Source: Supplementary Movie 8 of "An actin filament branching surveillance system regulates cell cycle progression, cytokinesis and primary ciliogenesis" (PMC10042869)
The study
The authors reduce the protein OFD1, found at centrioles and centriolar satellites, with siRNA or shRNA in cultured human cells, and test what this does to actin filaments, cilia, the cell cycle and cell division in normal, transformed and cancer cells.

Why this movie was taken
It is the control for a matching movie of OFD1-depleted cells. The cells are RPE1/TAg, human hTERT-RPE1 cells stably transformed with SV40 T antigen, transfected with a control siRNA, so OFD1 is not depleted. Green is GFP-tubulin, which labels microtubules; red is RFP-LifeAct, which labels F-actin. It is a single two-colour panel of living cells from a laser scanning confocal microscope (20x or 40x objective, 37 °C). The methods give one image every 5 min for this type of recording; there are 21 frames, and the printed clock runs from 0 to 100 min. Scale bar 25 µm.

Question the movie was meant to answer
How are F-actin and microtubules arranged over time in control transformed cells, and do any cells in the field divide during the recording?

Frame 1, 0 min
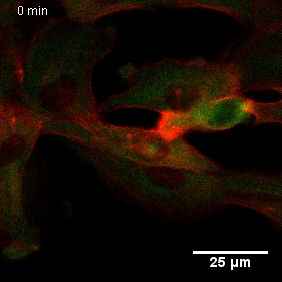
These transformed epithelial cells use two polymer systems to hold their shape and, when they divide, to rebuild it. F-actin with myosin forms the cortex and edge bundles that pull on neighbours and substrate; microtubules, mostly organised from the centrosome, fill the cytoplasm and at mitosis are recycled into a spindle while the cortex stiffens and rounds the cell. SV40 T antigen disables p53 and Rb, so these cells should cycle readily. With OFD1 intact, the movie gives the baseline for actin and microtubule behaviour.

Most cells are now in interphase: they are spread and attached to one another around cell-free gaps, with nuclei that exclude much of the GFP-tubulin and LifeAct-lined concave margins that suggest edge bundles under tension. Tubulin looks diffuse because single microtubules are not resolved here.

Two cells differ. One is compact, elongated and rich in tubulin around a darker oval, probably its nucleus, with dense F-actin at both ends, strongest where it meets its neighbours; it may be retracting, migrating, starting to round, or respreading after division. The neighbour beneath that dense actin holds a compact tubulin focus over its darker nuclear area, about three times brighter than its surroundings. That is probably centrosomes gathering microtubules, as in prophase. No spindle or furrow is visible, so division is not established.

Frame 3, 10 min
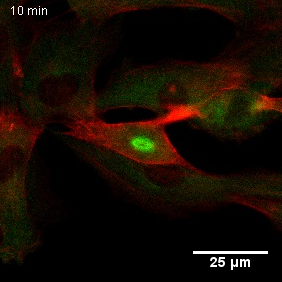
The cell just below the dense actin contact has entered mitosis and gathered its microtubules into a compact early spindle. At 0 min it had a small tubulin focus, probably its centrosomes, against a darker nuclear area. By 5 min that dark area has blended into the cytoplasm, suggesting nuclear envelope breakdown. By 10 min an intense tubulin ellipse about 8 µm long has formed, with a darker core where the unlabelled chromosomes may lie. The jump fits the fast, dynamic microtubule nucleation known at mitotic onset; a focus shift could add brightness. The cell also draws in its margins and its LifeAct cortex strengthens, as expected when RhoA-driven actomyosin begins rounding, though it remains tethered.

The compact cell noted earlier is not rounding for mitosis: it keeps a dark nucleus and spreads into the gap behind an irregular actin edge, its tubulin dimming probably as it thins. Its dense actin end narrows into a taut tether; whether it recently divided remains unknown.

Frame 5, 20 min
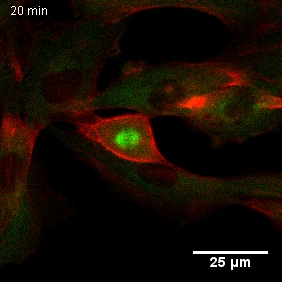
The mitotic cell lets go of one neighbour and rounds further while its spindle is still assembling. Its tether to the dense actin mass is only a thin strand by 15 min and gone by 20 min. The actin mass snaps about 6 µm toward the compact cell by 15 min and stays there, so that actin belongs mainly to the compact cell's end and was probably under tension. The freed mitotic cell draws back, carrying its spindle about 5 µm toward its remaining attachments. Its LifeAct cortex becomes brighter and more continuous, consistent with myosin-driven stiffening, though tethers at its other corners keep it wedge-shaped.

The spindle stays 8 to 9 µm long and widens slightly, from about 5 to 6 µm, while a dimmer band deepens across its middle and leaves two tubulin-rich ends. The band may be where unlabelled chromosomes gather between the poles. This fits prometaphase passing into metaphase, when microtubules capture and align chromosomes; spindle tilt could also broaden it. Neither separating spindle halves nor a furrow is visible, so anaphase is not established.

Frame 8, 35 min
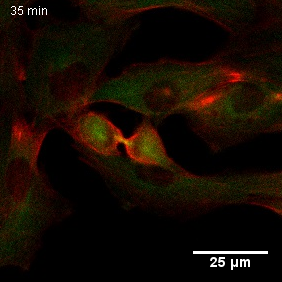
The mitotic cell passes from chromosome segregation through furrowing in about 10 min, answering the question: a control cell divides during the recording. By 25 min its spindle has lengthened by nearly 2 µm to about 10.5 µm, and its two tubulin-rich ends have moved apart around a dimmer middle. This is consistent with late metaphase or, more probably, early anaphase; unlabelled chromosomes leave the exact onset open.

By 30 min the cell furrows across the spindle axis. LifeAct is strongest at the furrow, while tubulin persists between the two halves. In other animal cells, midzone microtubules position RhoA activation, which builds a contractile actomyosin ring, and that probably happens here.

By 35 min ingression leaves two similar-sized daughters joined by a bridge about 6 µm long containing both F-actin and a narrow tubulin bundle, probably compacted midzone microtubules. Tubulin in each daughter is now diffuse, fitting spindle disassembly. The daughters pull apart, still attached to neighbours that may help hold them. Abscission is not yet visible.

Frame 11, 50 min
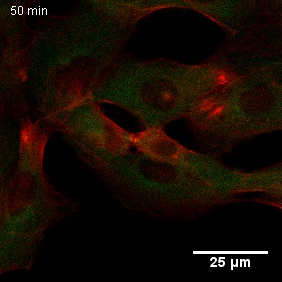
The two daughters leave mitosis and respread as interphase cells, still joined at the bridge. Their strong LifeAct cortex weakens by 40 min, as expected when mitotic RhoA-myosin contractility falls and adhesions rebuild. Each flattens, which probably also dims its tubulin. The daughter farther from the dense actin at the culture's left edge elongates away from its sister along the underlying neighbour.

Tubulin in both daughters now lies mainly away from the bridge. By 50 min the elongating daughter has a tubulin-poor oval near the bridge, probably its re-formed nucleus; the sister's is less clear. This fits interphase microtubules regrowing from centrosomes left at the old spindle poles, though these are not resolved.

The bridge keeps F-actin and some tubulin but dims by 50 min, so abscission is not established. The formerly compact cell and its neighbour spread into the gaps, while their dense actin contact breaks into smaller, dimmer bundles, probably remodelling as tension eases.

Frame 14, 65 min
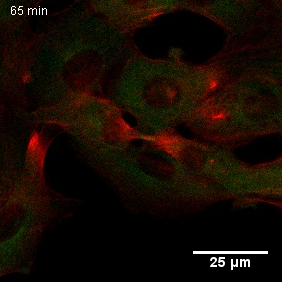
The daughters keep spreading apart but have not separated: their intercellular bridge is still intact about 35 min after furrowing began. It still holds a narrow tubulin bundle, 5 to 6 µm long as it was at 50 min, so its earlier dimming was not abscission. Such a constant length fits a stable midzone-derived bundle rather than one being stretched. In other cultured cells bridge microtubules persist until they are cut, in HeLa on average about 90 min after furrow ingression [PMC10908825].

LifeAct builds up in both daughters on either side of the bridge, forming wedges that taper into it. This suggests F-actin bearing tension as the cells pull apart, though local thickness could add signal. Both daughters now have distinct tubulin-poor nuclei, and the elongating daughter's moves several micrometres farther from the bridge. A small LifeAct spot stays ahead of it, perhaps actin near the centrosome or on vesicles; no marker settles this.

The daughters and the neighbour above them nearly close the gaps between them, re-forming the sheet. By 65 min that neighbour also extends a rounded, tubulin-containing protrusion with little LifeAct into the opposite gap, possibly a bleb.

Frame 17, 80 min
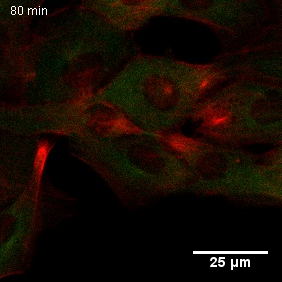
The daughters behave increasingly like interphase members of the sheet, yet stay linked 50 min after furrowing. Between their LifeAct wedges the bridge has faded to a thin strand, still about 6 µm long, in which tubulin outlasts most of the F-actin, as expected when the ring's actin disassembles before the midbody microtubules are cut. It could also be dipping out of focus, so abscission remains unproven.

The daughter on the far side from the dense actin moves its nucleus another 6 µm or so from the bridge, with the small LifeAct spot still leading. Its sister now stretches in the opposite direction and carries its own nucleus that way. Both tubulin-poor nuclei have broadened since 50 min, from roughly 45 to over 70 µm² in this plane, as expected when nuclei re-expand and flatten after mitosis. The cells close the two small gaps flanking the bridge and narrow another to a slit, while the underlying neighbour draws in part of its free margin.

The upper neighbour's protrusion gained LifeAct by 70 min and was largely gone by 75, supporting a bleb retracted by a rebuilt cortex. The dense actin near the culture's left edge narrows into a tapered bundle, probably under tension.

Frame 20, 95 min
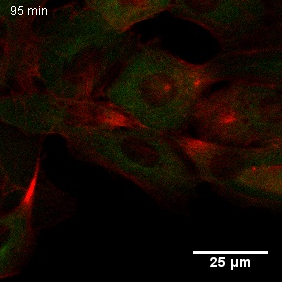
The two daughters keep parting and may now be separating. The gap between their LifeAct wedges roughly doubles, from about 6 to 12 µm by 85 min and about 13 µm by 95, mostly as the elongating daughter's F-actin-rich end draws away. A very faint tubulin strand is just traceable at 85 min but not at 90 or 95, about an hour after furrowing. That fits cutting of the bridge microtubules; in HeLa the membrane is cut later [PMC10908825], so abscission need not be complete, and a bridge outside the confocal plane would look the same. The daughter's nucleus moves about 5 µm farther, its LifeAct spot still leading.

The cell at the culture's left edge pulls its dense actin bundle about 11 µm away from the adjoining cell margin. The bundle keeps a length near 8 µm and speeds up, from about 0.4 to 1.0 µm/min, so the cell's tail draws in with the bundle rather than the bundle itself contracting. This suggests myosin-driven retraction as adhesions release, slower than the earlier snap. A thin LifeAct strand trails behind, probably a retraction fibre.

The upper neighbour balloons again into the gap by 85 min with a tubulin-containing, LifeAct-poor protrusion. LifeAct marks its rim by 90 min and only irregular remnants remain by 95, supporting repeated blebbing with cortex rebuilding.

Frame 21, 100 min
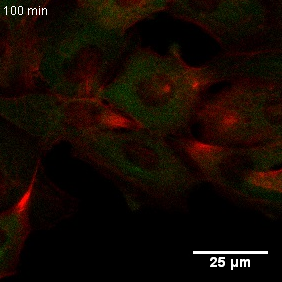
The two daughters part further with no visible link, strengthening the case for separation. The tips of their LifeAct wedges go from about 13 to 17 µm apart, mostly because the elongating daughter draws its rear away and carries its nucleus about 3 µm onward, with a smaller recoil of its sister's tip. An out-of-focus or unlabelled membrane bridge still cannot be excluded. The spot ahead of the nucleus is no longer distinct. There, a tapered, tubulin- and LifeAct-rich region with sharp actin edges draws in and brightens; it may be a contracting neighbour or the daughter's own front.

The left-edge cell keeps withdrawing its dense actin bundle by another 4 to 5 µm, at the faster pace just reached, and the bundle now shortens slightly. The thin strand's tip barely moves, so that end is probably still anchored while actomyosin withdraws toward the cell body.

The upper neighbour smooths much of its ragged margin but raises a smaller tubulin- and LifeAct-containing protrusion, so edge remodelling continues. No second division is seen; this control cell needed about 25 min from early spindle to two daughters.

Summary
These T-antigen-transformed cells keep F-actin at their cortex and edges to bear tension, while microtubules fill the cytoplasm and are rebuilt into a spindle at mitosis. Most cells stayed in interphase, spreading and reshaping their contacts. One cell divided. It held a tubulin focus over its nucleus at 0 min, assembled a compact tubulin-rich spindle by 10 min and lost a tether to its neighbour by 20 min, when a strong, continuous LifeAct cortex surrounded it. Its spindle lengthened by 25 min, a LifeAct-rich furrow cut across the axis by 30 min, and a narrow bridge joined two similar-sized daughters by 35 min. The cortex then weakened as the daughters respread, with nuclei probably re-formed in both by 55 min and larger by 80 min. The bridge kept a tubulin bundle about 6 µm long that faded by 80 min, was barely visible at 85 and could not be traced from 90 min, so its microtubules were probably cut, while abscission is likely but unproven. RhoA-driven contraction probably powered rounding and furrowing. Meanwhile, the cell at the left edge retracted a dense actin bundle with increasing speed between 80 and 95 min, then held that pace to 100 min.

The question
The movie answers the division part clearly: one control cell divides, with spindle assembly at 10–20 min, elongation at 25 min, furrowing at 30 min and a bridge at 35 min. No second division is seen. The actin part is answered well: F-actin lines margins and forms local bundles in interphase, encloses the mitotic cell (20 min), concentrates at the furrow (30 min) and later flanks the bridge (65–80 min). The microtubule part is answered only partly, because the spindle and bridge are visible but interphase filaments appear as diffuse tubulin. One division gives no rate. In the matching OFD1-depleted movie, one rounded cell held its spindle for about an hour before furrowing and then blebbed instead of respreading, against about 20 min from spindle to furrow here; single cells cannot establish OFD1's effect.

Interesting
1. The dividing cell never becomes spherical in this plane and remains tethered at its corners (20 min). Retained adhesions may guide spindle orientation or respreading, as retraction fibres do in other cells [PMC7614879]. The shape is certain, the role a guess. Label integrins and cadherins, cut tethers by laser and measure the division axis.

2. The daughters build LifeAct-rich wedges facing the bridge and move apart as it disappears: the gap doubles between 80 and 85 min and tubulin is lost by 90. Pulling may help break the bridge, or the wedges may simply be contractile rears. In HeLa, bridge tension delays abscission [PMC9730121], whereas in fibroblasts stretching can rupture the bridge without ESCRT complexes [PMC5823655]. I am moderately sure of the association, not of cause. Image CHMP4B with tubulin in z-stacks, measure traction, and block migration after furrowing.

3. The upper neighbour keeps a small LifeAct focus within its tubulin-poor nuclear area from 0 to 100 min. It could be intranuclear F-actin, actin in a nuclear fold, or a patch above or below the nucleus, including actin at the centrosome. I am sure it persists, but not where it lies in depth. Test with z-stacks, nuclear envelope and centrosome markers, phalloidin and a nuclear actin probe, since LifeAct itself could affect actin.

